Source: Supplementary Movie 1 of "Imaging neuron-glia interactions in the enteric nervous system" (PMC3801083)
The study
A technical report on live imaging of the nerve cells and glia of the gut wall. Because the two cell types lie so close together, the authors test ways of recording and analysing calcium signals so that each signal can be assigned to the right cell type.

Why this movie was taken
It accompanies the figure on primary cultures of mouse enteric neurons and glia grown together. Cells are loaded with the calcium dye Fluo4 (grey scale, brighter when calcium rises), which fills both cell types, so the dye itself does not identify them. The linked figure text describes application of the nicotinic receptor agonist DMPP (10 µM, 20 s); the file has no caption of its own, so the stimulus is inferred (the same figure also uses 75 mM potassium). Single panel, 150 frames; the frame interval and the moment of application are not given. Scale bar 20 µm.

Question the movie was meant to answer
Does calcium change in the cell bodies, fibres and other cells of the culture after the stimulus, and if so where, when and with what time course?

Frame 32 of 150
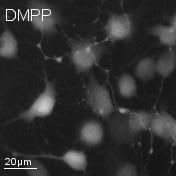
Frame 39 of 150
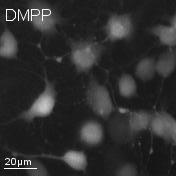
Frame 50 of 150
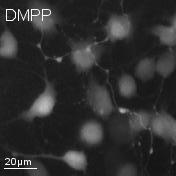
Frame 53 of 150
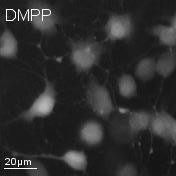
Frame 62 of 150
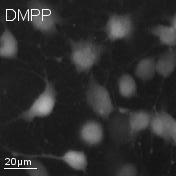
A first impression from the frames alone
Two modes of neurite response to DMPP: a slowly fading, DMPP-linked group and a repeatedly bursting axon. The main axon makes sharp jumps that clear within a few frames and recur until the end. The spot on the oval cell and the spots under the cluster light at frame 32, stay visible through about frames 60-64, fade by about frame 73, and are not clearly recruited by the bursts at 75, 87-90 or 128-147. The notes add one further step at 41 for the descending fibre and its spots, but not for the oval-cell beads. The notes treat these as separate neurons. A further possibility is a different mechanism: direct calcium entry through nicotinic receptors on the varicosities, prolonged while agonist is present, rather than spike bursts. A third is that the oval-cell spot is a local signal in the oval cell at a contact. Slow clearance of these small structures is hard to explain by volume alone, since the much larger varicosity on the main axon clears faster.

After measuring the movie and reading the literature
Different nerve fibres, different calcium rhythms during DMPP
In one field of cultured gut nerves, a thick fibre kept making calcium jumps after a nicotine-like drug had gone while thinner fibres reacted only during the drug; most of the thin ones cleared calcium about as fast as the thick one, and the paper already plots an example of each behaviour.

The deciding experiment, DMPP with tetrodotoxin, is not available, and there is one field and one application. So the mechanism is untested; only the pattern can be judged.

Cultured gut neurons carry nicotinic receptors, so DMPP should excite their fibres. The first reader saw a main axon that bursts to the end and small spots that fade slowly, and suggested that the spots reflect prolonged calcium entry through receptors on the terminals.

The contrast is real. The label is on in frames 31-70, about 0.5 s per frame, and everything first lights at frame 32. The main axon then jumps repeatedly, seven times after DMPP. In a held-out test, at most 1 of 32 thin pieces follows those later jumps in either split, and that one does not repeat. Drift and duplicate frames are absent.

The grouping is wrong. The right fibre makes a second sharp step at 41 in 11 of 12 pieces; the string to the oval-cell spot does so in 1 of 7, the upper thin fibre in 0 of 5, and the spot itself does not. Those instead dip and swell smoothly, clearly in the averages but in only 6 of 12 single pieces of the two fibres. The spots beneath the cluster show both.

The key argument, slow clearance, largely fails. After frame 51 the main axon decays with a constant of 7.2 frames and four of five thin groups with 5.8-7.0. The oval-cell spot alone is slower as a group, 12.8, and stays so under eight measuring choices. Against its being special, four other thin pieces gave long though uncertain values, and some main-axon points near the brightening cluster did too. The thin signals also begin falling near frame 53, before the label goes off.

The best reading is several axons with their own firing patterns and mostly ordinary clearance, about 70%. Receptor entry is not excluded for the smooth hump, because two frames per second cannot separate dense spikes from steady influx. A response of the oval cell itself is unlikely: its body hardly changes, and the spot ends a beaded string also lit by potassium.

The paper already shows this. Figure 3C marks the oval-cell spot as bouton 2; Figure 3E plots its peak, dip, hump and return beside bouton 1's repeated spikes; Figure 3D colours the thin fibres early only and the main axon early and late. The text leaves the difference undiscussed. Figures 2, 4 and 5 and the other three movies use other stimuli. Axonal nicotinic calcium signals are known elsewhere. What remains is one slow bouton, of low interest.

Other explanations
1. Direct calcium entry through nicotinic receptors on varicosities, prolonged with agonist (18% as main cause of the oval-spot/string hump).
 For: activity confined to the DMPP period; smooth hump without sharp steps; slow oval spot; axonal nicotinic calcium signals in TTX exist in hippocampus (PMC3857818).
 Against: fall begins before label-off; right fibre steps at 41 in 11 of 12 pieces; no slow clearance in 4 of 5 thin groups; a bouton in Fig 2E also stays raised for tens of seconds in the K+ figure, so a sustained bouton signal need not mean nicotinic entry (agonist in that trace inferred from the legend). Decisive test (TTX) not available.
2. Local signal in the oval cell (4%). Against: soma 83.8 at frame 31, 85.2 at 32, 81.5 at 50; beaded string shares the waveform; authors call it a neuronal bouton. The 1.4-level rise at 32 is not formally tested and may be spill from the spot.
3. String as a main-axon branch that fails after frame 32 (6%). For: starts near the main axon in the frame-32 map. Against: r = 0.00 with the main axon over frames 33-52, although frame-to-frame changes correlate weakly (0.29).
4. Artefact (2%). No drift; spill from the main axon would carry the late bursts.

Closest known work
PMC3801083 (opened): the same recording; Figs 3D,E already show both behaviours. Left over: the thin fibres split into at least two patterns, and 4 of 5 thin groups clear at the main axon's rate. These are details of one field, not a new phenomenon.

PMC3857818 (passages opened): nicotine raises axonal calcium in hippocampal cultures in TTX, with an acute and a 10-30 min alpha7-dependent phase. Differs in tissue, images every 10 s, spikes blocked.

PMC8365335 (passages opened): 10 µM DMPP raises calcium in 69% of mouse colonic cholinergic myenteric neurons, largely through alpha3beta4-type receptors. Measures neurons, not separate fibres.

PMC12724510 (passages opened): nicotinic receptors trigger spike bursts in dopamine axons, with a short refractory period. Different neurons, millisecond scale.

Other hits: titles and abstracts only.

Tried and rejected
- Hand-drawn ellipse at (92,107) found nothing; masks of pixels lit at frames 32-34 recovered the string.
- Fits from frame 42 span further activity and give long constants for most groups (main 16.3, string 16.9, oval 37.9); rejected as clearance measures.
- Late-step test with masks selected by late step is circular; replaced by the held-out test.
- Single-piece decay fits are noisy (1 failed, 1 unusable of 35), so group values carry the claim.
- One slow group: rejected by the counts of steps at 41.
- Drift, duplicates, saturation: none.
- Other movies as replicates: wrong stimulus.

